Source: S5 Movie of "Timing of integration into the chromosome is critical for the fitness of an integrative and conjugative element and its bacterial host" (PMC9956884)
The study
ICEBs1 is an integrative and conjugative element that normally sits in the bacterial chromosome and, when activated, can excise and replicate. The authors study the timing of its integration and use an element lacking xis (the excisionase gene), which cannot excise when activated.

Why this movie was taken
It is a control for the role of resident phages. The caption names strain SAM529: ICEBs1 Δxis, with SPβ, PBSX and skin deleted (the main text cites a related strain, SAM520, without SPβ and PBSX). Cells were grown at 37°C in minimal medium; D-xylose was added for 60 min to express rapI and activate ICEBs1. They were then washed and placed on nutrient-rich agarose pads containing DAPI. Blue is DAPI (DNA); the grey image appears to be phase contrast. Single panel. Stated imaging: every 15 min for 45 min, then every 3 min for 2.25 h; the file has 44 frames, slightly fewer than this implies, so exact frame times are uncertain. No clock or scale bar is evident.

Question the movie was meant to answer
In cells lacking these phage elements, how do DNA distribution, growth, division and cell integrity behave over time after a non-excising ICEBs1 has been activated?

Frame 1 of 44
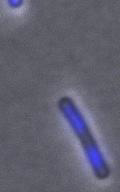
This is a *Bacillus subtilis* cell carrying ICEBs1 locked into its chromosome. Normally the element is kept silent by its repressor, ImmR. In other work, RapI leads to the protease ImmA cleaving ImmR, the excisionase Xis helps cut the element out as a circle, and the relaxase NicK nicks its origin so that it replicates by rolling circle. Without Xis, nicking and replication can still start, but inside the chromosome, where they probably stall or break forks and disturb DNA replication and segregation. Such damage can also induce PBSX and SPβ, whose lytic enzymes kill the host. With those phages removed, any arrest, DNA disorder or lysis seen here would have to come from the element itself or the cell's response to it.

After the hour of RapI expression, the main cell still looks intact: it is an even, phase-dark rod, so the envelope is holding its cytoplasm. Its DAPI-stained DNA forms two separate nucleoids, one longer than the other, with a DNA-free gap near midcell. The chromosomes have therefore been largely separated, and the gap is where a division septum would form or may already have formed; without a membrane stain I can't tell one cell from two joined daughters. Any damage is not yet visible at this scale. Only the end of a second DNA-containing cell lies in view.

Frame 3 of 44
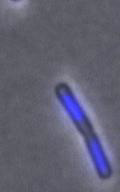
The cell is growing and dividing, but slowly. Over what should be about 30 minutes, the rod lengthens by only about a sixth. In the study's companion movies on nutrient-rich pads, cells whose ICEBs1 can excise lengthen by about a third to a half in their first 30 minutes, and phage-carrying Δ*xis* cells by about a quarter to a third. Even healthy cells therefore lag after the wash and transfer, and this one is somewhat slower still; the activated element could add to the lag, but one cell can't separate these.

A waist with a slight bend now appears in the DNA-free gap, close to the shorter nucleoid. This favours a septum between two still-attached daughters, probably with autolysins starting to split the shared wall into new poles. No DNA is visibly trapped there, so this division was probably set up before any damage could block it.

The shorter nucleoid has stretched to match its sister, consistent with continued replication or decondensation. The DAPI signal is somewhat stronger, but continuing dye uptake could explain that without more DNA. Both halves remain phase-dark, so neither has lysed.

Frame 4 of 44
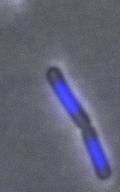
The envelope grows faster again, and the two daughters' DNA responds differently. Over roughly 15 minutes the joined pair lengthens by nearly a fifth, about as much as in the previous 30, so part of the early slowness was probably lag after transfer. In the companion movie, most cells with an excisable element grew by a quarter or more over the same interval, though one pair grew no faster than this one, so growth is at the slow end of normal here.

The longer daughter's nucleoid lengthens by about a sixth, nearly keeping pace with its cell, whereas the shorter daughter's stays about the same length. DNA-free cytoplasm widens at the outer poles and on both sides of the division site, so in the shorter daughter especially, protein and wall synthesis continue while chromosome replication or spreading lags. Forks stalled by NicK nicking and replication at the trapped element could cause this, as could nucleoid compaction during the nutrient upshift or after DNA damage. The DAPI signal now reaches the top of the display range, so its brightness no longer tracks DNA amount.

The waist is sharper and clear of DNA, supporting two daughters still joined at their new poles. Neither has begun a visible further division, and both remain phase-dark and intact.

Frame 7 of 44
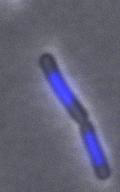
Both daughters keep building envelope, but only the shorter one's nucleoid lengthens noticeably. The joined pair grows by roughly an eighth over what should be about nine minutes. This implies a doubling time near an hour, similar to the previous interval, so growth is steady but at the slow end of what excisable-element cells show in the companion movie, where most double in about 40 minutes.

The shorter daughter's nucleoid extends by nearly a tenth, mostly into the cytoplasm beside the division site. Some fork progress or loosening of the chromosome could explain this, but length alone doesn't show that new DNA was made. The longer daughter's nucleoid barely lengthens while its cell grows by about an eighth, so there the lag between wall growth and DNA spreading has increased. Neither nucleoid splits into two sister masses, so no new round of segregation is visible, and neither daughter starts another constriction.

The DNA-free zones widen at both outer poles and at the longer daughter's new pole. The daughters remain hinged there, with their shared wall probably only partly split. Both stay phase-dark, so they are neither arrested nor lysing.

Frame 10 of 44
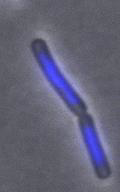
The longer daughter is now spreading its chromosome much faster than it builds envelope. Its nucleoid lengthens by more than half, stepwise over what should be about nine minutes, while that cell grows by only about an eighth. DNA extends toward both poles and fills much of the empty cytoplasm beside the division site. The change is too fast for replication alone at this growth rate, so the nucleoid is probably mostly loosening or separating its copied arms, and a thinner, fainter outline fits the same DNA stretched over more length. The earlier DNA-poor zones were therefore at least partly reversible compaction, not simply a lack of DNA.

The nucleoid also narrows toward its new-pole end. This could be the start of sister separation or just uneven packing, but no gap has opened. The shorter daughter's nucleoid extends only modestly, so the two sisters are behaving differently.

The constriction deepens, consistent with continued splitting of the shared wall. Both daughters remain phase-dark, and neither begins a new constriction.

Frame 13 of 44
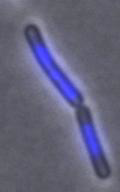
The daughters keep enlarging, but their chromosomes now behave in opposite ways. The pair lengthens by about a tenth over roughly nine minutes, so the near-hour doubling time holds. In the longer daughter, the nucleoid still outpaces the cell, extending by about a sixth while the cell grows by less than a tenth, and reaches close to the new pole. Its narrowed stretch thins further, then fills in again, leaving only slight dips and no DNA-free gap. That weakens my suggestion that sister separation was starting; the DNA there was probably being repacked, or the sisters remain linked.

The shorter daughter's nucleoid instead contracts by about a sixth, mostly at the end, while its cell lengthens, widening the DNA-free cytoplasm at both poles. This looks like compaction, and could reflect DNA damage or changed transcription; DAPI cannot distinguish these, or exclude some DNA loss.

The new poles are rounder and barely touch, so wall splitting is nearly complete. Neither daughter constricts again, and both stay intact.

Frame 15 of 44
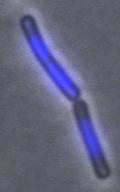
The chromosome in the longer daughter is now gathering into two connected lobes, the arrangement expected when copied sisters begin to move apart. A pinch forms almost at midcell, sharpens and persists over what should be about six minutes, while the nucleoid extends somewhat faster than its cell. This revives the sister separation that my last note played down. Thin DNA signal still bridges the lobes, so segregation is incomplete; late replication or unresolved links could hold them together, and compression-blurred DAPI edges make the pinch's exact depth uncertain.

The shorter daughter's nucleoid re-expands by about a tenth, roughly in step with its cell, so the DNA-free cytoplasm at its two poles does not shrink. The contraction has therefore stopped and partly reversed in length, which fits changed packing better than continuing DNA loss, but the nucleoid still fills less of its cell than before.

The pair lengthens by about 6%, so growth continues near the earlier pace. Neither envelope constricts at a new site, the daughters still touch, and both remain phase-dark and intact.

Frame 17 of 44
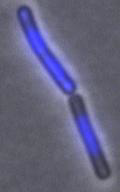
The longer daughter is spreading DNA into almost its whole length without completing sister separation. Faint DAPI signal appears in its outer pole, beyond a dimmer stretch, and a small, brighter patch forms at the new pole; both persist over what should be about six minutes. Outward-moving chromosome regions, perhaps near the origins, could explain this, but DAPI has no locus marker and compression blurs the patches' borders. The midcell pinch holds at first, then becomes shallower, with DNA still running through it. The lobes therefore have not resolved into two nucleoids, so links or unfinished replication remain possible.

The shorter daughter lengthens by nearly a tenth, yet its nucleoid stays about the same length, so DNA-free cytoplasm widens at both poles. Its re-expansion has paused while wall growth continues, again uncoupling the two.

Neither cell visibly constricts at midcell. Both remain phase-dark, so disturbed DNA organization has not yet led to lysis.

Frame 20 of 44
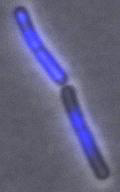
The longer daughter is losing its cytoplasm and turgor, the first clear sign here that its envelope is failing. It keeps its length for about six minutes, then within a single interval, which should be three minutes, it shortens by roughly a tenth and loses nearly half of its phase darkness, while its sister stays as dark as before. *B. subtilis* wall is stretched elastically by internal pressure, so a leaking membrane would let it recoil this fast and let dense cytoplasm escape, whereas merely arrested growth would do neither. Its interior had already looked slightly paler than its sister's for some minutes, so a slower loss may have come first. Tilting out of the focal plane is unlikely, because the rod outline stays sharp.

The DAPI signal in its nucleoid is at the top of the display range, so extra dye uptake cannot be judged there; the DNA-poor stretch near the outer pole does become hazier, from dye entry or from DNA packed into a shorter cell. Its midcell pinch sharpens, and a faint band crosses the paler interior there, perhaps a septum, but the shrinkage means this need not reflect active segregation.

The shorter daughter still lengthens by about a tenth, and its nucleoid resumes spreading and gains a faint waist. The failure is therefore cell-specific, and with PBSX and SPβ absent, their lytic enzymes cannot be the cause.

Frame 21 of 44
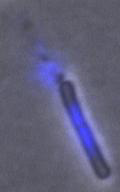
The longer daughter lyses. Within one interval, probably three minutes, its rod disappears, leaving small dark remnants and a diffuse DAPI cloud wider than the cell had been. Its wall must have broken, because a leaking membrane alone would leave a rod-shaped ghost. The released chromosome probably swells as it loses the crowding and confinement that kept it compact. Most of the cloud lies beside the new pole, but that doesn't locate the breach.

This fits the shrinkage and paling just before, so leakage of the cytoplasm preceded complete breakdown of the wall. PBSX and SPβ lysins are absent, so host autolysins acting on a weakened wall are one candidate. Another is CwlT, the wall hydrolase encoded by ICEBs1 for conjugation, although this movie tests neither.

The shorter daughter stays phase-dark and lengthens slightly. Its nucleoid extends by about a tenth but leaves both poles free of DNA. Its shared pole had therefore sealed before its sister burst.

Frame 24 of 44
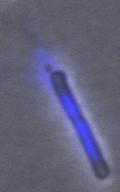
The surviving daughter keeps growing and now spreads its chromosome faster than its envelope, apparently moving toward sister separation. Over roughly nine minutes the cell lengthens by about an eighth, no slower than before, so its sister's lysis has not visibly harmed its wall or turgor. Its nucleoid lengthens by about 40%, with the largest step early in the interval, and shortens the DNA-free zone at the outer pole. The zone at the pole beside the lysed sister stays about as long. That speed again points to loosening or movement of existing DNA more than new synthesis.

The faint waist sharpens near midcell into two lobes, the longer one toward the outer pole. DAPI signal still bridges them, so segregation is incomplete. The cell outline dips slightly there, but that could be a bend rather than early constriction.

The burst sister's DNA cloud thins and fades, through diffusion, nuclease digestion or both, with bleaching possibly contributing. Most of its dark remnants disappear, leaving one speck beside the survivor's pole.

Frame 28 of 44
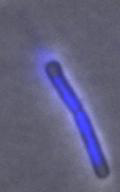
The surviving daughter is pulling its two chromosome lobes farther apart along the cell, and may be starting to divide between them. Over roughly twelve minutes its nucleoid lengthens by about a third while the cell grows by only about a tenth, so existing DNA is probably still loosening and moving outward. Both DNA-free polar zones shrink, and a fainter front of DNA advances toward the lysed sister's side before filling in. DNA can therefore re-enter this pole despite the earlier compaction.

The boundary between the lobes narrows to a thin DNA-poor line near midcell, slightly closer to the lysed sister, though compression sharpens it and could hide a bridge. The cell now bends there, as the earlier pair did at its division site. That favours a new septum over the simple bend I considered before, but without a membrane stain it remains tentative. If DNA still crosses, closure would depend on clearing it.

Elongation appears somewhat slower than before, yet the cell stays phase-dark and intact. The sister's last dark speck disappears, while a diffuse DNA remnant persists at the pole.

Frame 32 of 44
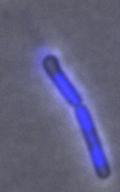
The surviving daughter is probably completing a division, and its outer half is already separating its DNA again. The bend and waist deepen into a notch, strengthening the case for a septum whose shared wall is starting to split. DNA abuts the notch on both sides, and faint DAPI signal there means a trapped strand cannot be excluded.

In the outer half, the nucleoid dims at a point within the first few minutes, then forms two similar-sized masses. The gap persists and widens, with a faint strand still crossing it. Overlapping replication rounds could supply these sisters, although breakage or uneven compaction could look similar. No constriction accompanies the gap.

The half beside the lysed sister barely lengthens. Its nucleoid stays about the same length or shortens slightly, while DNA-free cytoplasm widens at the pole, so the earlier DNA advance there has stalled. The whole pair grows only about 6% over roughly twelve minutes, slower than before and mostly in the outer half. Both remain phase-dark: growth is faltering without visible lysis.

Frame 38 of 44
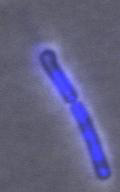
The outer daughter is losing the neat two-way split of its chromosome even as it grows. Within about nine minutes the gap between its two DNA masses largely refills, so my last note overstated it as a persistent separation. A DNA-poor stretch then reopens closer to the division site, leaving masses of unequal length, while DAPI signal that was diffuse at the outer pole gathers into a small patch, variable in brightness. That patch could be a leading chromosome region, unevenly packed DNA or a broken-off fragment. The lysed sister showed similar polar DNA before it failed, but one precedent doesn't make it a warning sign.

Growth slows further: the pair gains only about 5% over roughly eighteen minutes, mostly in the outer daughter. The inner daughter has nearly stopped elongating, its nucleoid shortens slightly, and its far pole stays free of compact DNA, though somewhat hazier. The new poles round up and the main nucleoid recedes on the inner side, but a small DAPI spot then appears at the inner daughter's new pole, next to the division site. A trapped strand or a trailing loop of chromosome therefore cannot be excluded. Both cells remain phase-dark.

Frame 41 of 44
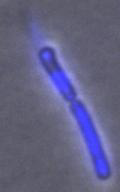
The outer daughter's chromosome closes up again into one continuous nucleoid instead of completing sister separation. Over what should be about nine minutes, its polar DNA patch first rejoins the main mass, then the DNA-poor stretch fills in. That makes a detached fragment less likely. The sisters may still be linked or incompletely replicated, and the earlier gaps were probably shifts in packing, though DAPI cannot distinguish these. DNA draws back slightly from the outer daughter's new pole, while the small spot on the inner side of the division site remains.

In the inner daughter, a compact DAPI spot appears at the far pole, fades, then returns brighter, while the main nucleoid stays short. It could be a chromosome region moving in and out of focus or changing its packing, or a fragment.

The pair lengthens by only about 2%, so growth is nearly stalled, yet both cells stay phase-dark. Beyond the inner cell's far pole a new DAPI streak appears within about three minutes, just as the polar spot fades, then strengthens. The total signal there rises several-fold without a matching loss from the old cloud beside the pole, so the streak is hard to explain by the lysed sister's visible remnant alone. DNA may be leaking from this pole, or more of the remnant may have drifted into view or focus.

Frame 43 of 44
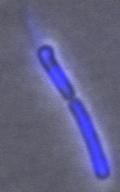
The pair has now essentially stopped elongating: over what should be about six minutes its length changes by no more than measurement error. The outer daughter has joined the inner one in arrest, yet both stay phase-dark and full length, without the abrupt shortening that preceded their sister's lysis. Wall growth has therefore stopped without visible turgor loss.

In the inner daughter, the polar DAPI spot loses its compact edge and extends toward the main nucleoid, partly filling the DNA-poor stretch between them. This favours a loosely packed, still-attached chromosome region over a fragment, though diffusing DNA could look similar. The streak beyond this pole persists, so a slow leak there remains possible. The small spot beside the division site fades as DNA withdraws from that new pole, so any strand there has probably cleared.

The outer daughter keeps one continuous nucleoid, with no sister separation or new constriction. Unresolved replication at the locked element could explain this, but dye or pad stress remains possible.

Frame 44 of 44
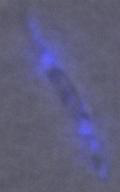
Both remaining daughters lyse in this interval, probably three minutes, so their growth arrest ended in envelope failure. Their phase-dark bodies and bright surrounding halos vanish as cytoplasm escapes, and the long nucleoids become clumps and haze. One pale, rod-shaped ghost lies across the former division site. It nearly matches the inner daughter's length, so it is probably that cell's wall, emptied at the far pole and pushed back as DNA left. The outer daughter seems more thoroughly broken, leaving DNA clumps and a small dark remnant.

The streak beyond the inner daughter's far pole brightens and joins the released DNA, which fits a leak that had already opened at that pole.

Which cell failed first is unresolved. Near-simultaneous failure suggests shared weakening, or one burst damaging its neighbour. Death here didn't require PBSX or SPβ. In other work, rolling-circle replication of ICEBs1 stuck in the chromosome causes a drop in viability within three hours of induction (PMC3715440), so replication damage is a plausible cause; CwlT is a more speculative one, and this movie alone can't exclude dye or pad stress.

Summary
When ICEBs1 is activated without Xis, it stays in the chromosome, where nicking and replication can probably disrupt host DNA. Nominal times run from frame 1, because exact times are uncertain. At the start, the main *B. subtilis* cell was intact, with two separate nucleoids, and was probably already dividing. The pair grew rather slowly, with an apparent doubling time near an hour from about 30 to 70 min, while nucleoids lagged, compacted, spread and formed partial gaps. At about 93 min the longer daughter abruptly shortened and lost nearly half its phase darkness, so it was leaking; by about 96 min it had lysed. Its sister kept growing and probably divided by about 129 min. Those two daughters then slowed and stopped elongating by about 162 min, and both lysed by about 165 min, leaving DNA clumps and a rod-shaped ghost. A new DNA streak beyond one pole from about 153 min may mean that cell was already leaking. Deaths therefore came late, after continued growth and at least one division, rather than immediately after activation.

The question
The movie answers this partly. It clearly shows that these cells can still lyse without PBSX, SPβ and skin: one bursts between frames 20 and 21, and two more between 43 and 44. DNA separates well at the first division (frames 1–10), but later nucleoids distribute unevenly and reversibly (frames 10–41). Growth continues slowly and then stalls (frames 32–43), while a second division is probable (frames 28–38). The resident phages are therefore not required for these deaths. The movie alone does not show that ICEBs1 causes them, because it follows one small lineage without an uninduced or element-free control. The study's companion movies help: phage-carrying Δ*xis* cells, imaged on pads whose description mentions no DAPI, mostly lyse between about 75 and 150 min, whereas cells with an excisable element keep dividing for 3 h. Earlier work also ties the loss of viability to rolling-circle replication of the trapped element (PMC3715440). Dye or pad stress is therefore unlikely to be the whole cause, but this strain was not tested without them here.

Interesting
First, shortening by about a tenth, together with loss of nearly half the phase contrast, preceded the first lysis, suggesting that cytoplasm and turgor leaked before the wall broke down. I am fairly confident, but from one cell. Faster imaging with propidium iodide and a membrane-potential dye, with and without osmotic support, would test it.

Second, nucleoid gaps and polar DNA patches appeared and then merged back, suggesting linked or incompletely replicated sisters, or simply changing compaction. The reversals are fairly clear; their cause is not. Labelled origins, termini and replisomes in Δ*xis* cells with or without *nicK* could separate these.

Third, sisters' lineages died about 70 min apart. The first cell burst within about 12 minutes of its last clear elongation, whereas the final pair failed in the same interval after slowing over half an hour. Inherited damage, different ICEBs1 activity or contact between neighbours could explain this; confidence is low. Tracking many lineages with an element reporter and a Δ*cwlT* comparison, alongside uninduced and DAPI-free controls, would test whether timing follows element activity.

